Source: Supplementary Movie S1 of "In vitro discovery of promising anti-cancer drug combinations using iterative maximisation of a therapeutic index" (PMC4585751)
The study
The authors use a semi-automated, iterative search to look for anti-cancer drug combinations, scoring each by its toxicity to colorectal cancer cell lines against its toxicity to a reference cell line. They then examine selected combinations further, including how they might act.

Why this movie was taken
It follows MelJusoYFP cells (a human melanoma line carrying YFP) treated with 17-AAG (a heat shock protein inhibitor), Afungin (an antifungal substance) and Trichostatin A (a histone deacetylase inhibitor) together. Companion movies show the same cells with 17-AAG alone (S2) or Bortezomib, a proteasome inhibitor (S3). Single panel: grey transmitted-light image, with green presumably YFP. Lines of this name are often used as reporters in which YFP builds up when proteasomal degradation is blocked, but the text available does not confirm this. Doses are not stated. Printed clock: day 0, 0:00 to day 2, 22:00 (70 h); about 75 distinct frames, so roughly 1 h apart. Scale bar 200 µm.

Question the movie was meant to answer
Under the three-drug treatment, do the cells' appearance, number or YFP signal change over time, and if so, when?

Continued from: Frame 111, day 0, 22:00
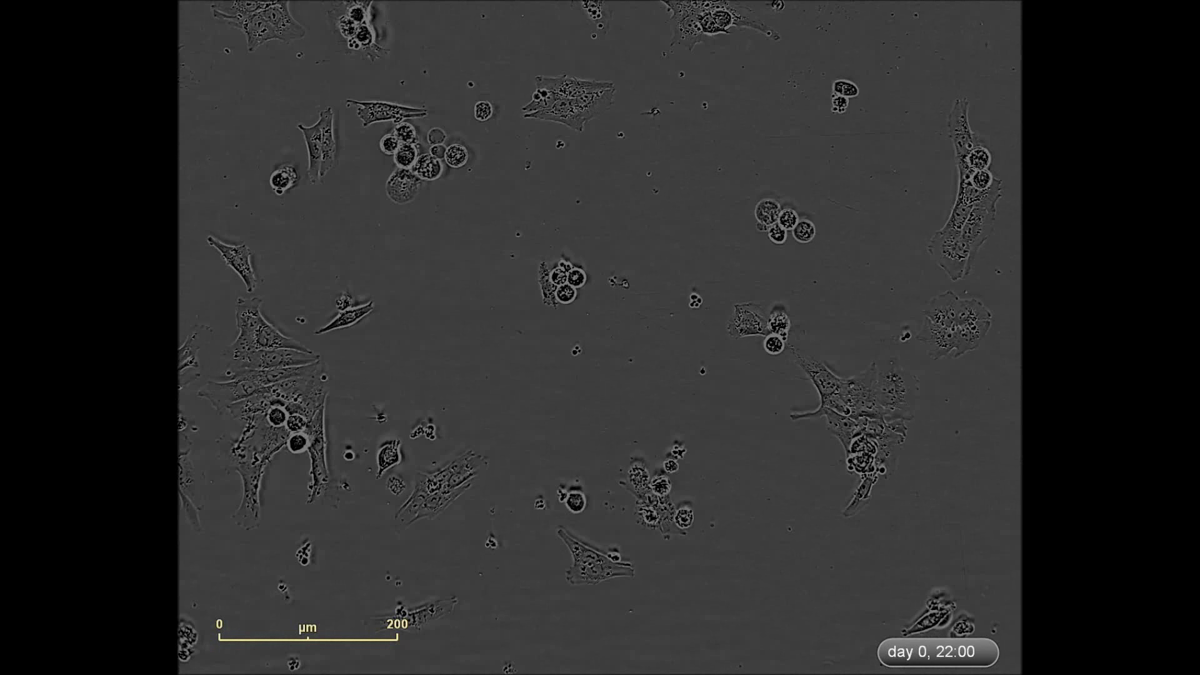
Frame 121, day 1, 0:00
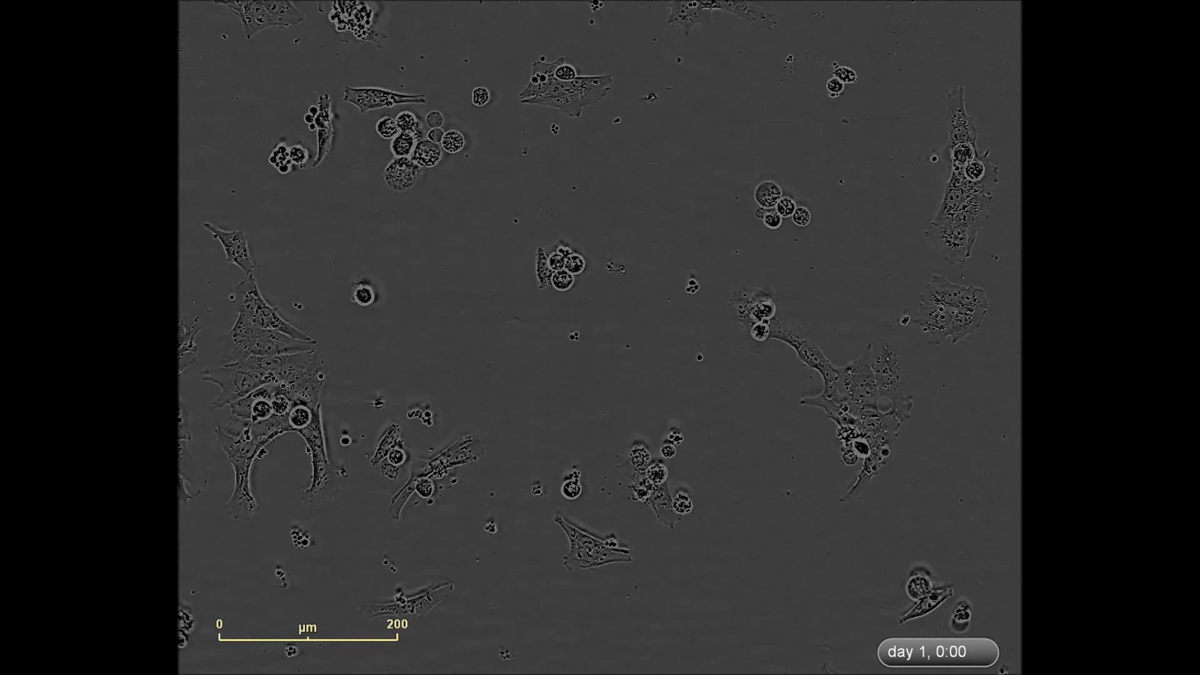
Cell death continues in scattered individuals, while some survivors can still rebuild adhesion. The slim spindle next to the large flat group has withdrawn both tips into a single sphere. Near the ballooned knot, a polygonal cell shrinks to a narrow strip edged with round blebs, and its rounded neighbour becomes a bunch of small spheres, as does a cluster at the upper field edge. Blebbing on this scale suggests strong actomyosin contraction, probably apoptotic.

In the large group, the gap opens into a smooth arch, with remaining cells stretched around it. Their concave edges suggest that they still bear tension on surviving adhesions.

Other cells go the other way: the compact oval beside the flat polygonal cell spreads again, and a process now joins the right-hand branched group to its small neighbour. Cytoplasm in the lower cluster extends a fresh tip, so I correct my reading that its last attached part was simply thinning away. YFP remains undetectable, so this death still proceeds without visible reporter accumulation.

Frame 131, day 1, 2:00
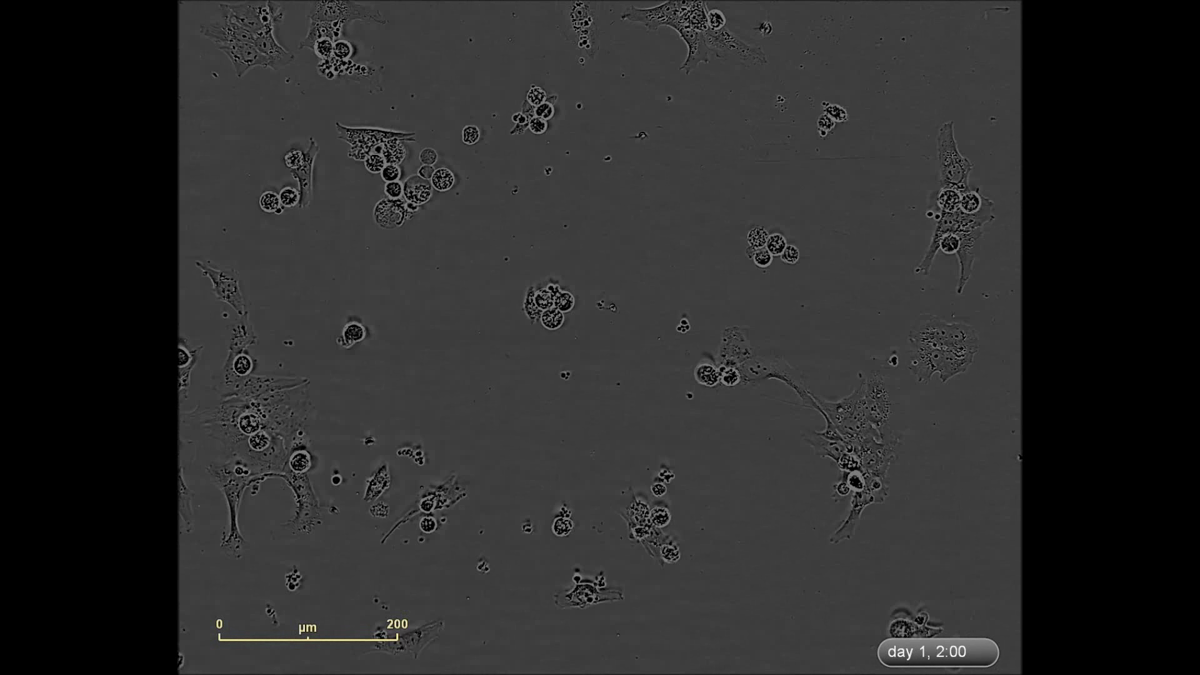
Some of the remaining spread melanoma cells are now giving up their adhesions, leaving fewer intact sheets. At the top of the large flat group, the triangular cell has rounded into a sphere on a thin residual strand, breaking up the broad link to the spindle above. The flat patch of several cells near the ballooned cluster, which had one rounded cell at 0:00, has collapsed almost entirely into spheres, and the cell below the lower cluster has contracted and blebbed. The process joining the right-hand branched group to its small neighbour has thinned to a thread, as a process does when it is stretched or withdrawn.

In the isolated four-sphere cluster, one sphere has lost its refractile rim and become granular, suggesting late membrane failure. The blebbing neighbour beside the narrow strip is now two mostly smooth spheres, so I correct my earlier reading: that bleb mass was probably more than one cell, with blebs partly retracted, and not clear fragmentation.

The spindle above the ballooned cluster has broadened, so some survivors still reshape. YFP remains undetectable.

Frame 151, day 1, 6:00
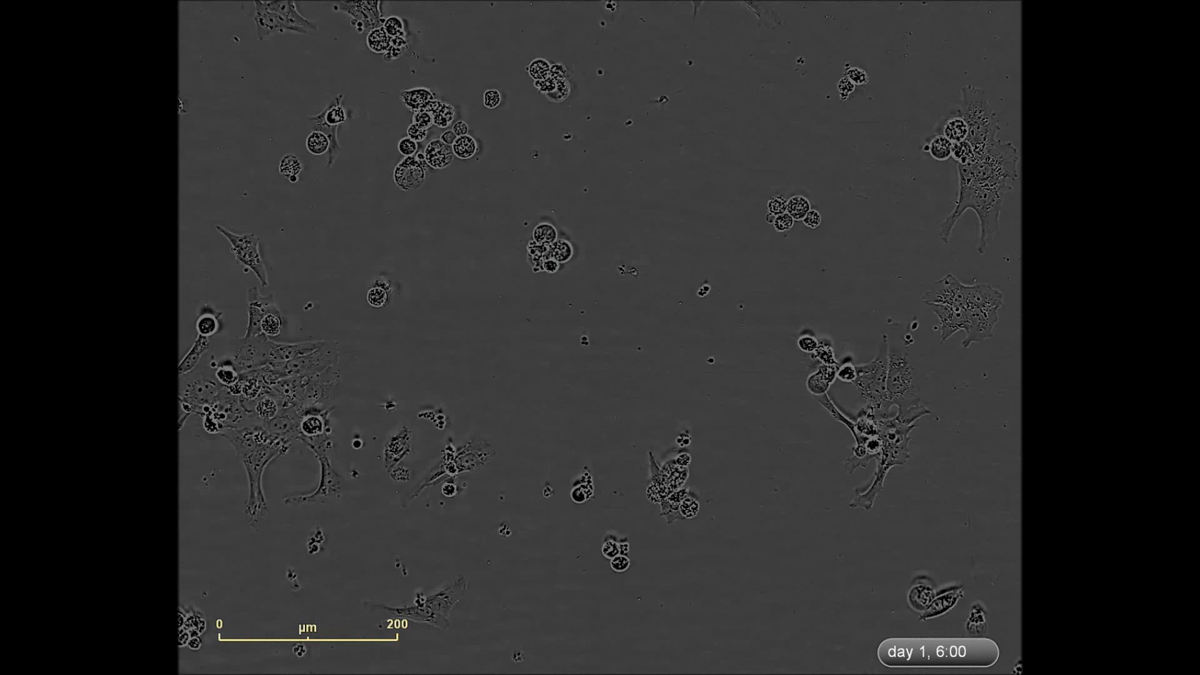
The melanoma cells are still dying through contraction and blebbing, while the surviving sheets continue to bear tension and reshape. The isolated round cell beside the large group swells into a mass of blebs by 4:00, then shrinks to a small granular sphere by 6:00, a sequence that fits apoptosis, though its membrane integrity is untested. The cell below the lower cluster loses its flat base by 4:00, leaving spheres and small blebs. The last strip-like cell on the ballooned cluster contracts to a short, tapered body after 4:00 but keeps its attachment.

At the right-hand branched group, the thread shortens and hauls the small group in, moving its cells about 100 µm between 4:00 and 6:00, so the link was mechanically secure and the survivors' actomyosin still pulls strongly. The small group arrives as spheres, one carrying a large pale balloon, a sign that a membrane or its cortex is failing.

The elongated group above broadens and loses one sphere, probably by re-spreading. In the large group, several spheres lose their bright rims, from flattening or membrane failure, but the sheet holds. YFP remains undetectable.

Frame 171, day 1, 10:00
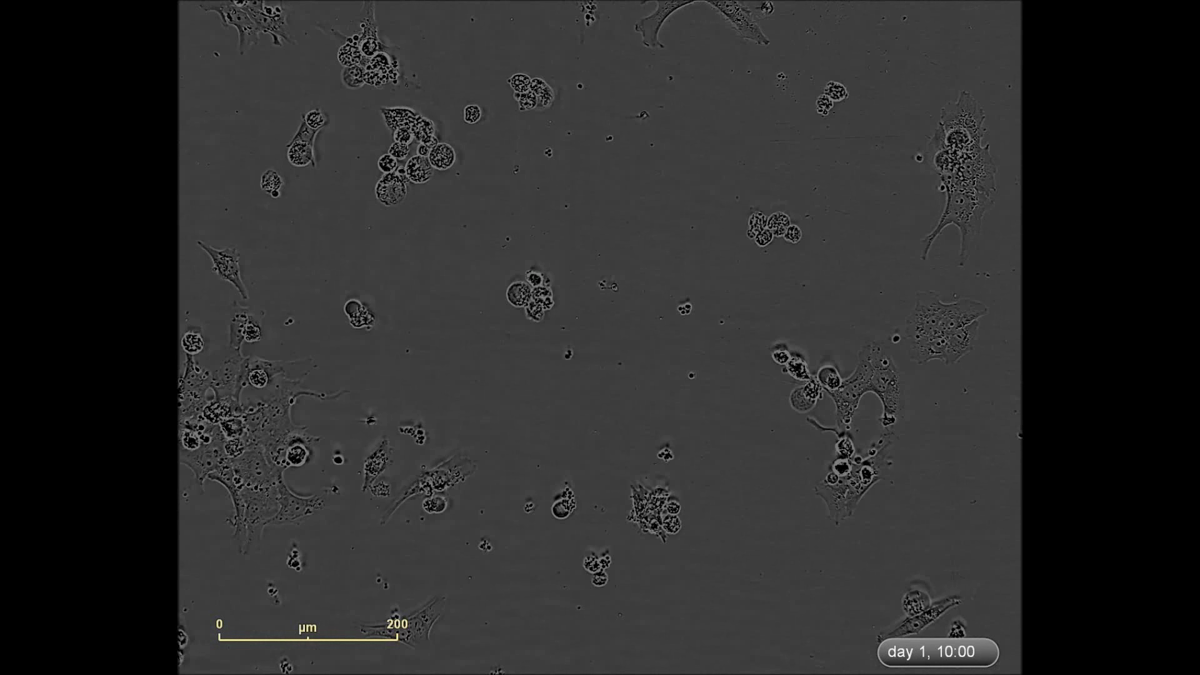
Some dying melanoma cells are now reaching membrane failure, while attached cells still rearrange their adhesions. The isolated cell above the large group, granular at 8:00, carries a smooth, pale balloon by 10:00. The right-hand branched group, which already bore one pale balloon, gains a second swollen sphere, and one sphere of the central cluster enlarges and pales. Water entry through a failing membrane or a detached cortex probably drives this, so apoptotic-looking cells may be ending in secondary necrosis.

In the right-hand branched group, a small opening at 8:00 widens into an arch by 10:00. A strand that had reached the balloon now ends freely and turns wavy, so it has let go at its tip and lost tension. The large group withdraws its broad right edge, leaving a thin curved process, yet cytoplasm largely fills its lower arch: the sheet is remodelling rather than simply peeling away. The compact cell in the lower corner steadily extends into a long spindle beside its rounded neighbour, so survivors can still re-spread after 34 h.

YFP stays at the limit of detection, with at most a trace over one dark sphere of the central cluster.

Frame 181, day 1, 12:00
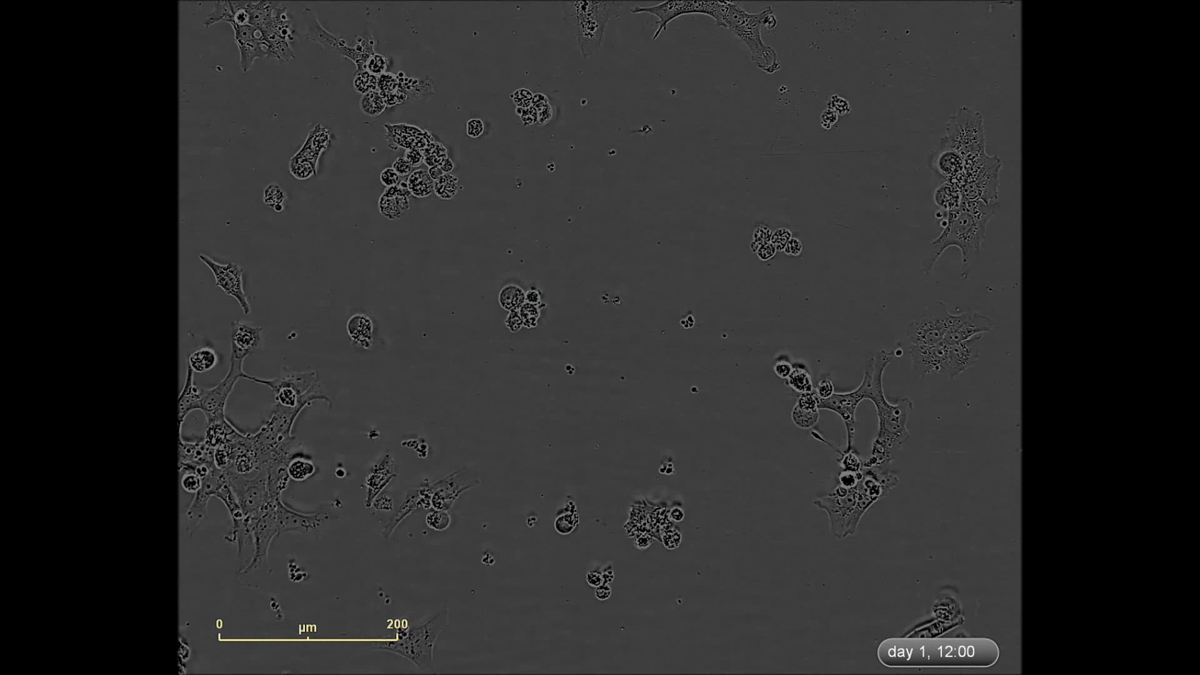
The large flat group is opening from within as its cells pull on their shared adhesions. By 12:00 a wide polygonal opening lies below the upper sphere-bearing cell and a smaller one has formed near the field's edge. Smooth, concave borders and thin cytoplasmic strands outline both, as expected when contractile cells pull against few anchoring points; whether the openings will grow or be refilled cannot yet be told. The thin process on its right side has retracted to a short arc.

The right-hand branched group is partly rebuilding: its right arm has reached the small lower group, closing the arch into an oval gap. The formerly wavy strand has straightened but still ends in a free, thickened tip short of the ballooned body, so it is a process anchored at one end and not a restored link under tension.

In the isolated ballooned cell, granular contents now fill much of the swollen body, probably through mixing or collapse of the balloon after membrane damage. The bottom-centre cluster shows a new sphere at its margin, probably a cell rounding up. Without clear YFP, death and retraction continue alongside limited re-adhesion.

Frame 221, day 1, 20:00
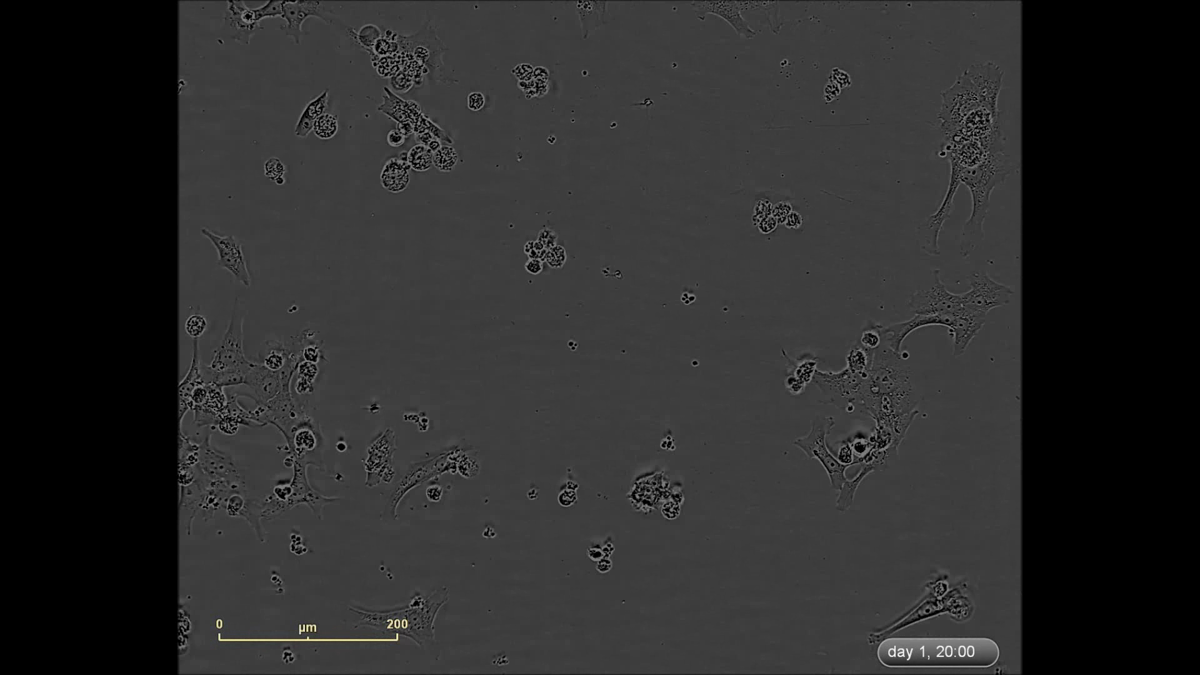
The surviving melanoma cells are rebuilding sheets and even gathering in a dying neighbour, so the drugs have not abolished adhesion or protrusion. The large group's wide opening loses its upper border by 14:00, then largely fills as cells spread into it between 16:00 and 18:06, though a gap persists lower down. At 14:00 its outer cell extends a process toward the isolated ballooned cell; by 16:00 that body has left its place and a similar granular mass sits on the group's margin, probably pulled in on the process. Engulfment is not shown.

The right-hand group fills its oval gap, while the flat polygonal patch lengthens toward it and joins by 20:00. The openings were therefore reversible gaps in a living, contractile sheet.

Swollen bodies on the central cluster and beside the lower cluster give way to compact granular spheres, through rupture or bleb retraction. YFP remains undetectable. In the companion bortezomib movie most cells of this line glow within the first hours, so these spreading survivors are probably not under a comparable proteasome block.

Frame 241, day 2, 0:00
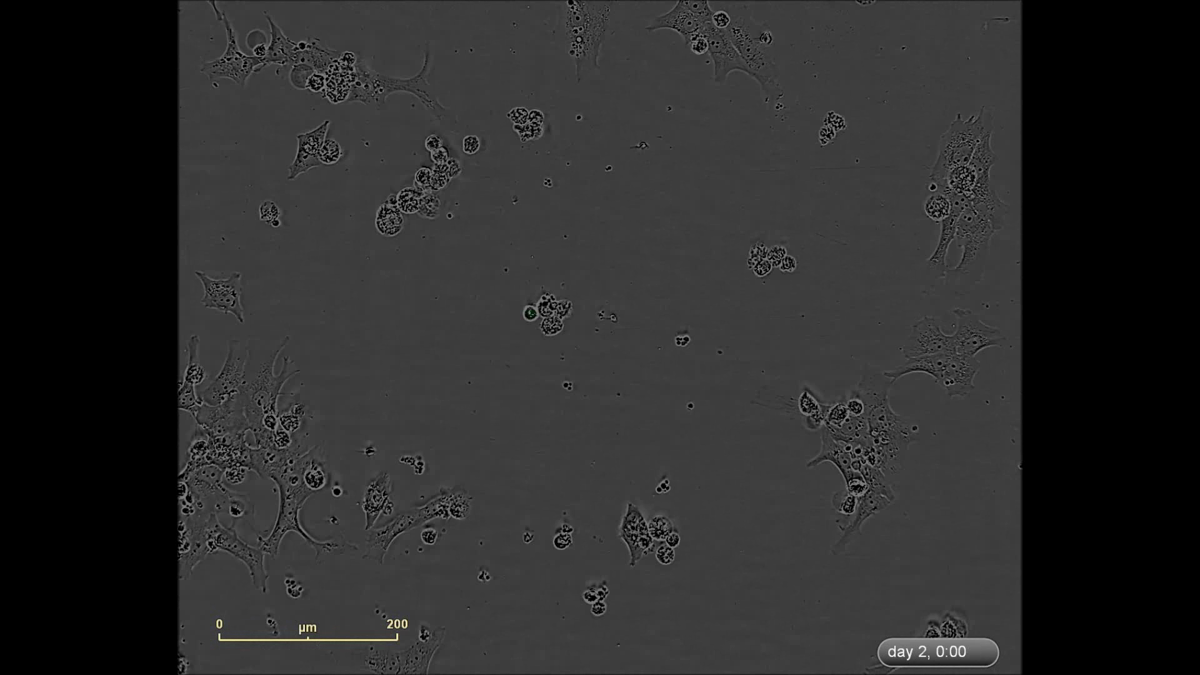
Surviving melanoma cells are still spreading while others die, and YFP has reappeared in one rounded cell. By 0:00 a small, dark, refractile sphere on the edge of the central cluster is faintly YFP-positive, the first clear signal since day 0; its neighbours are negative. Late failure of reporter degradation or Trichostatin A-driven expression could explain it, though autofluorescence of a dying cell is possible.

Among the attached cells, the granular mass in the bottom-centre cluster puts out a tapered process by 22:00 and is a flattened, two-tipped cell by 0:00, so a living cell had persisted among the rounded bodies there. Two isolated spindles broaden into polygons. The large group sends long protrusions outward by 22:00, then flattens into fans, while a wide arch opens lower down.

The ballooned cluster goes the other way: its flat cell is still spread at 22:00 but is replaced by a chain of spheres by 0:00, an abrupt loss of adhesion. Two days in, the drugs have produced no uniform fate.

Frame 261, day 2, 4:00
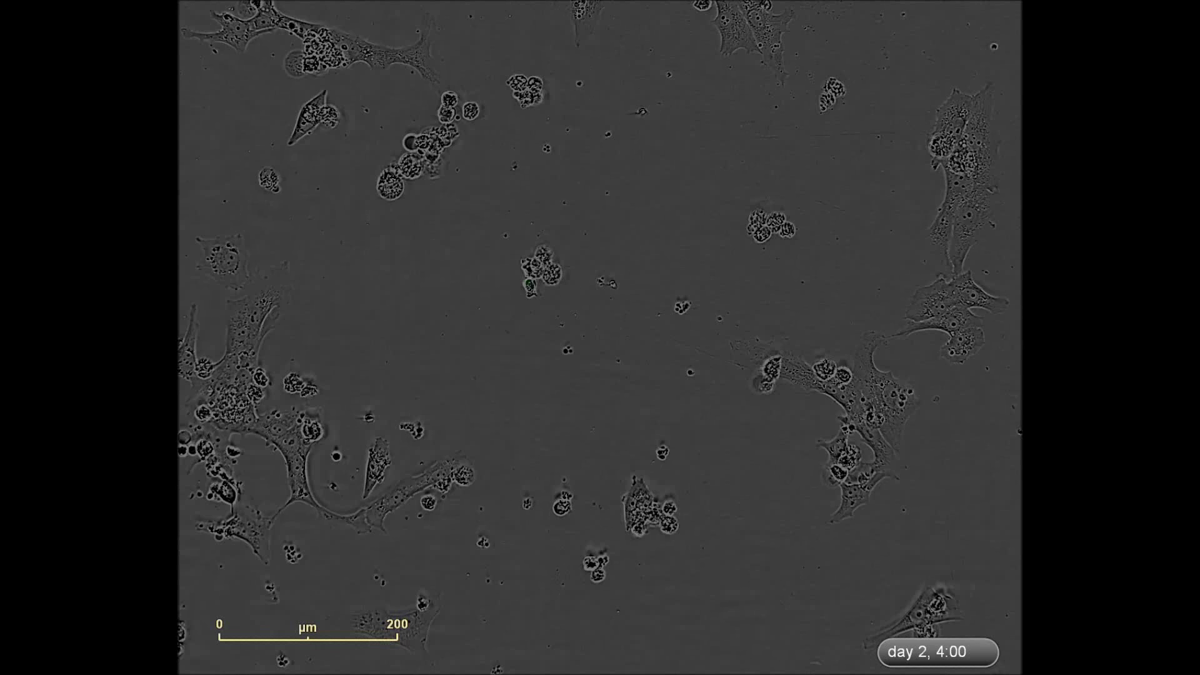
Surviving melanoma cells are still migrating and building new contacts, while neighbours in the same group collapse. The large group's lower arm reaches toward the spindle beside it by 2:00 and is a continuous curved bridge by 4:00, so adhesion and contractility still work here. Meanwhile its upper fans have narrowed to one column, with a granular clump left outside the sheet, probably cells that rounded and lost contact. Only after 2:00 does the cytoplasm bordering the lower arch contract into dark, condensed bodies, suggesting death.

A sphere-bearing cell on the right-hand branched group moves outward behind a thin lamella, and the elongated group above now touches the flat cells below. The bottom-centre cell broadens as an adjoining sphere probably flattens into it.

The YFP-positive sphere remains faint. Its central cluster turns as a whole, carrying it along, so the clump is barely anchored and the sphere's changed position is not migration. The sphere itself becomes irregular with a small projection, which blebbing or weak protrusion could give, so its viability is unresolved. No neighbour turns positive.

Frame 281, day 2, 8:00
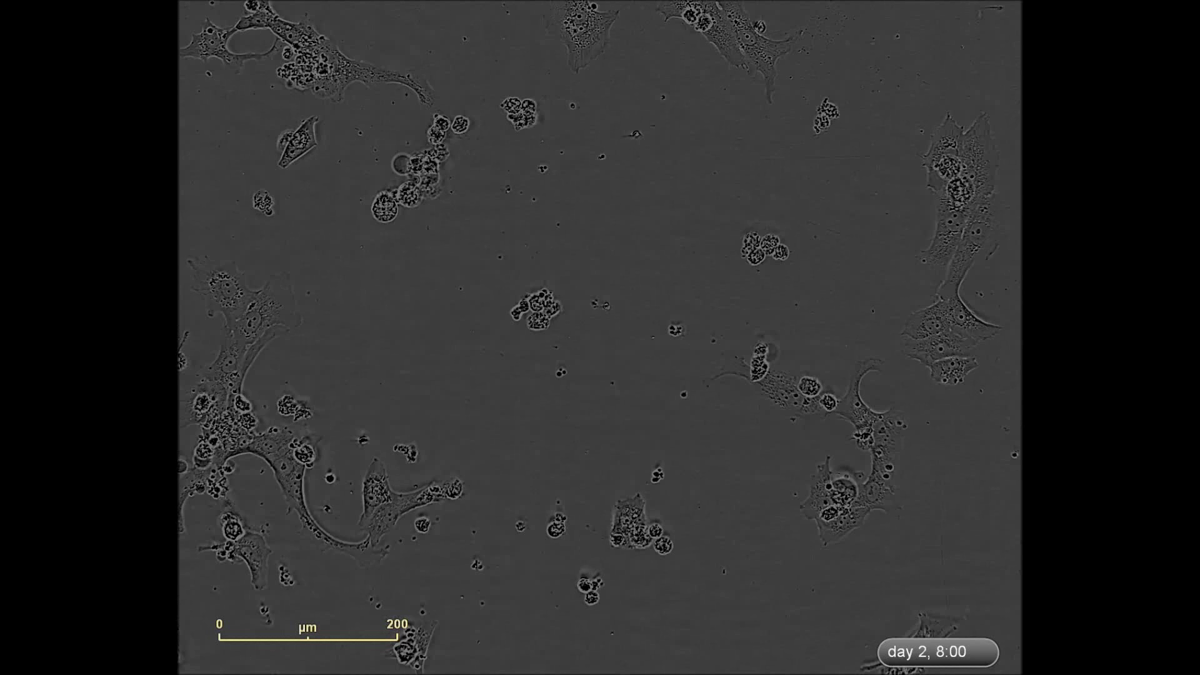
Surviving melanoma cells are still gaining contacts in some places while losing sheet area in others. The isolated flat cell above the large group touches its upper column by 6:00, and by 8:00 the two end in broad adjoining fans. The curved bridge persists at 8:00, with the nearby solitary spindle now joined to its far end. That spindle's new neighbour has meanwhile narrowed to a granular, sphere-tipped arm, so contact formation and retraction occur side by side.

The right-hand branched group extends outward at 6:00, but by 8:00 it has lost much of its central sheet and its arms are slender and curved. Contractile pull on weakening adhesions probably explains this. The bottom-centre cell broadens into a flat quadrilateral, further evidence of viability.

Faint YFP persists in a sphere of the central cluster at 6:00 but is undetectable by 8:00, when the sphere has shrunk into a narrow, two-lobed body. That favours a dying cell leaking or losing its reporter over renewed degradation in a healthy one, although the signal was always close to the limit of detection. No neighbour turns positive, so this is no population-wide reporter response.

